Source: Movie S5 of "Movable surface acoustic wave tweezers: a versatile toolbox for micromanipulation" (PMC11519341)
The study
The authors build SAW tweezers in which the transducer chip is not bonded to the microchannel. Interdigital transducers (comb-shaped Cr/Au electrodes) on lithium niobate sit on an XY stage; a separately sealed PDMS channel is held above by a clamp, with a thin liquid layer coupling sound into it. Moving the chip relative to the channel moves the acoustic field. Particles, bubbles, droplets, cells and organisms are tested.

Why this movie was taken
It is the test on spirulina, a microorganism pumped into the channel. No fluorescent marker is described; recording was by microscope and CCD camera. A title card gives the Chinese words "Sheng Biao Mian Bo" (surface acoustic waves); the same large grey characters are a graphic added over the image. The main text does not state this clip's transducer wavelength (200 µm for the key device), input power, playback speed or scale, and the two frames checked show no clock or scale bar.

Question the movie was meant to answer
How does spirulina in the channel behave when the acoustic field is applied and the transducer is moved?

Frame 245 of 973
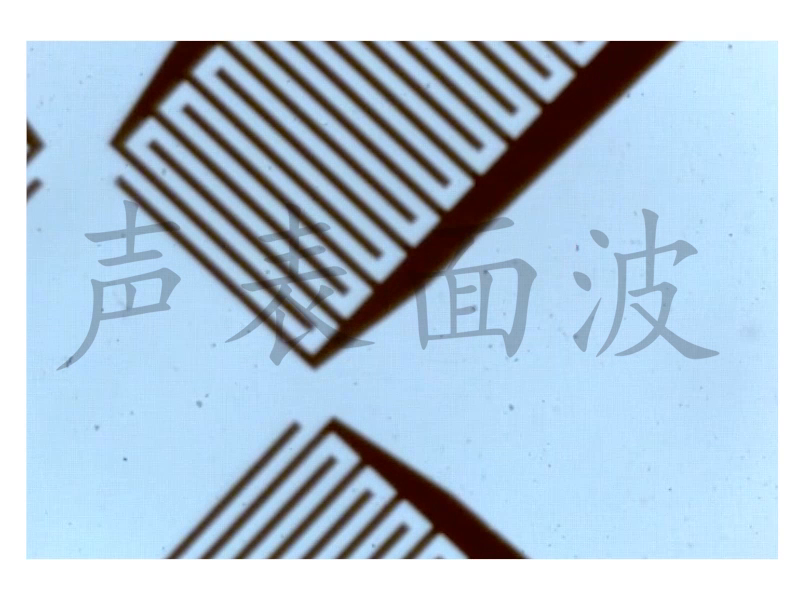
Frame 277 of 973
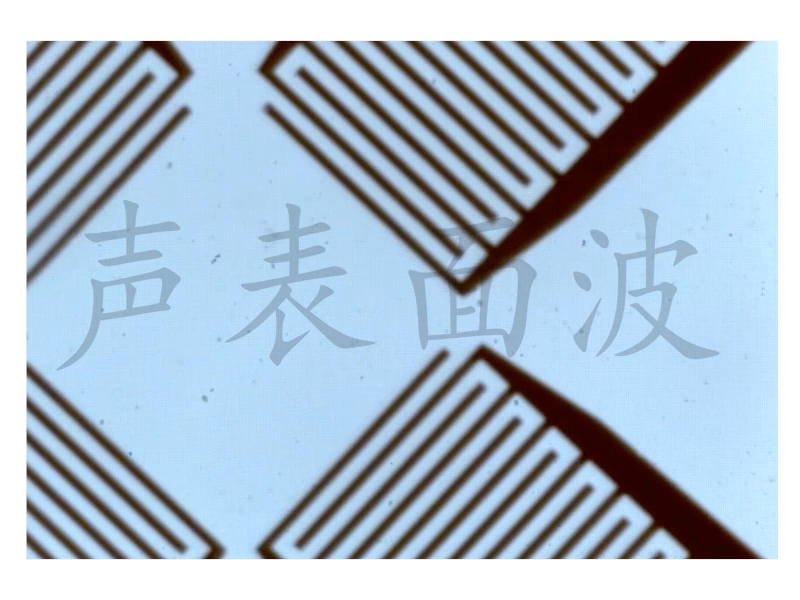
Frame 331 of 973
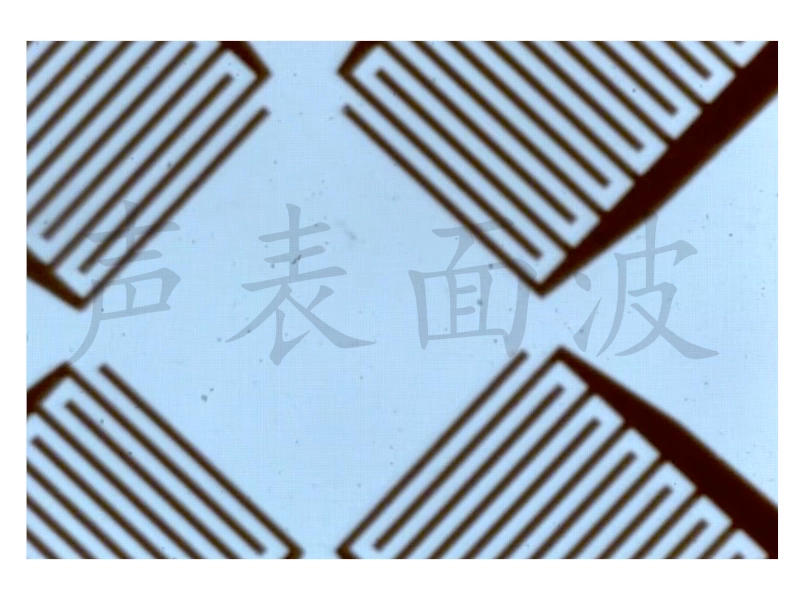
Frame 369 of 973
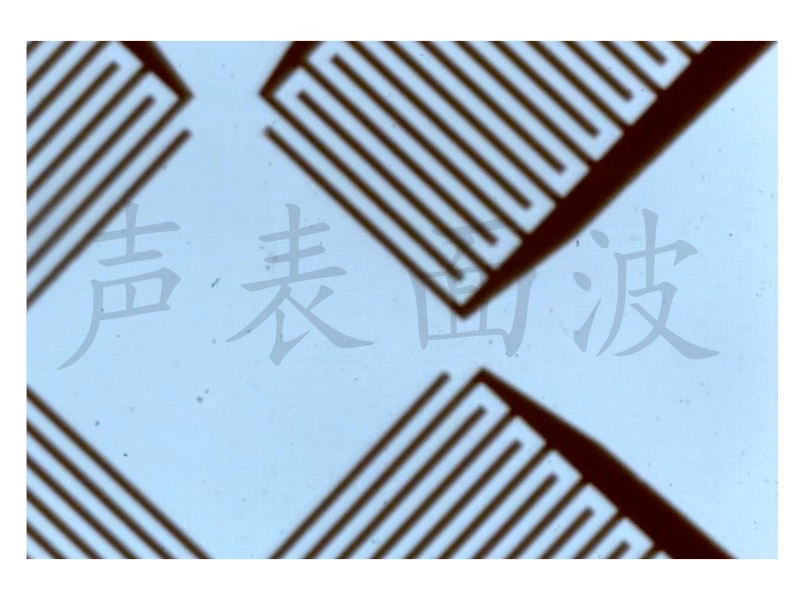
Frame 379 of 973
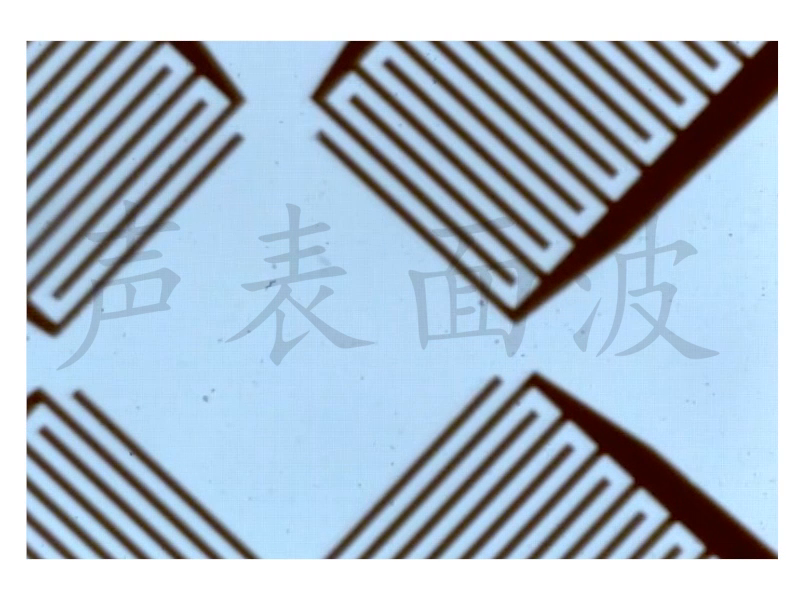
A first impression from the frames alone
The organism escapes its trap site and is recaptured at a diagonal neighbour, revealing a multi-site trap. Seen: an abrupt chip jump of about six finger spacings leaves the body far behind. After a return pass it follows the chip again, 1.2 to 1.5 finger spacings nearer the upper electrodes than before. Established: if neighbouring fingers are half a wavelength apart, two independent crossed standing waves give sites one finger spacing apart along each beam, and the diagonal neighbour is about 1.4 away. Inference: if the two pairs are instead coherent, their fields interfere and strong sites of one kind are nearest neighbours along that diagonal, also about 1.4 apart. A hop straight along the diagonal would then need no skipped site. The notes considered only the first lattice. The single slip may thus tell whether the two beams add coherently, and it is the only failure of the hold in the clip.

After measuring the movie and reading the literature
Fast stage jumps throw spirulina between sound traps
In one movie of one spirulina, the two biggest jumps of the sound-making chip each left the body behind; it was caught about four trap steps away, slipped again on the return, and ended diagonally next to its first trap, as fits a trap grid the paper already shows.

What could not be tested comes first. The cause of the slips and the type of lattice rest on two slips of one body in one movie; no slip was provoked, the drive phase is not given in the passages read, and none of the four other movies opened could show the effect. The image of Fig. S7 was not viewed.

A spirulina about 14 pixels long is carried along drawn characters by moving the transducer chip beneath it. The first reader noticed a slip after which the body is held elsewhere relative to the electrodes, and suggested that the diagonal shift could tell whether the two beams add coherently.

I registered the electrodes in 457 of 457 decoded frames and tracked the body in 452. Relative to the chip it sits in one site until frame 253 and in another from 263 to the end, displaced by +0.99 and -0.99 finger spacings along the two beams, 1.40 in all. That part is right.

The event differs from the description. Between 253 and 255 the chip jumps 6.21 spacings along one beam. The body follows about two and is recaptured about four spacings back, at a third site, where it moves with the chip for three decoded frames. The chip then jumps back 5.4 spacings and the body slips by about +5 and -1, reaching the final site. The diagonal shift is the sum of two long slips, not one diagonal hop. The body turns during the episode and then regains its usual angle.

The two slips are the two largest of 456 chip steps; one step of 3.9 spacings was followed without loss. This fits the speed limit and node-to-node slipping that the paper describes, but a brief loss of power is not excluded. If the clip plays the stated 301 s evenly and the wavelength is 200 µm, the slipping steps would average roughly 0.8-0.95 mm/s and the largest held step 0.6 mm/s (inference).

Both hops lie within 0.15 of whole finger spacings, which favours discrete traps, although the middle site is loosely measured (SD 1.4 and 3.6 px over three frames). Both are even, as a coherent lattice requires, but chance gives that one time in four. The stronger evidence is the paper's Fig. 2e, where dots over a similar chip are staggered along the diagonal. The coherent-versus-detuned distinction is established (PMC5059748).

What remains is one double slip not mentioned in the passages read, in mild tension with the statement that the device did not lose control of the target, since the body was regained at once. In the final site it is held tightly along both axes (SD 1.3 and 1.7 px), more like a point trap than the node line described for spirulina; this specimen is small, so that may be no conflict.

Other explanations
1) Independent lattice with a site at every finger (beams in quadrature or detuned): about 20%. It fits the whole-number hops as well; only the 4-to-1 parity and Fig. 2e speak against it. The deciding test, in-phase against detuned drive, is not in the data. 2) A single straight diagonal hop, as the reader proposed: rejected by the stop at B and hops of about 4 and 5 fingers. 3) Continuum recapture with no lattice: unlikely; 4 of 4 components within 0.15 of an integer has chance about 0.8%, but this was worked out after seeing the data. 4) Acoustic power briefly off: about 10%, not excluded; the body moving about 2 pitches with the chip in the first jump argues for drag. 5) Edited cut or time omitted between frames: debris shows the same scene, but omitted time cannot be excluded; it would change the speeds, not the sites.

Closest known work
Nearest: PMC11519341 (source, opened in passages): same device, with the dot lattice, the escape mechanism and the speed limit. Left as new: only this one double slip and its three measured sites. PMC5059748 (opened in passages): orthogonal transducer pairs driven at slightly different frequencies so that the force fields add, giving a square array at half-wavelength spacing; same-frequency pairs are computed from the resultant pressure field. Same coherent-versus-independent distinction; differs in static droplet arrays, no moving chip, no slip. PMC4659840 (opened in passages): four SAW transducer sets at 90 degrees pattern cells in a grid of minimum-displacement sites; static, no hop. Other search hits were not opened.

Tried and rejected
A full-resolution registration and a full-frame background attempt returned nothing and were replaced. Frame 261 was mis-registered at first (error 0.059), refitted against the whole mosaic and confirmed in the full run, with no error above 0.02. A first seeded track lost frames 277-283; the later track recovered them at site C. Lag against chip step in frames 265-973 gives correlations of about -0.5 along both axes, the sign expected of drag in a trap. Single-hop reading rejected. The S1 jump scan mixes particle, label and electrode blobs and was not used.

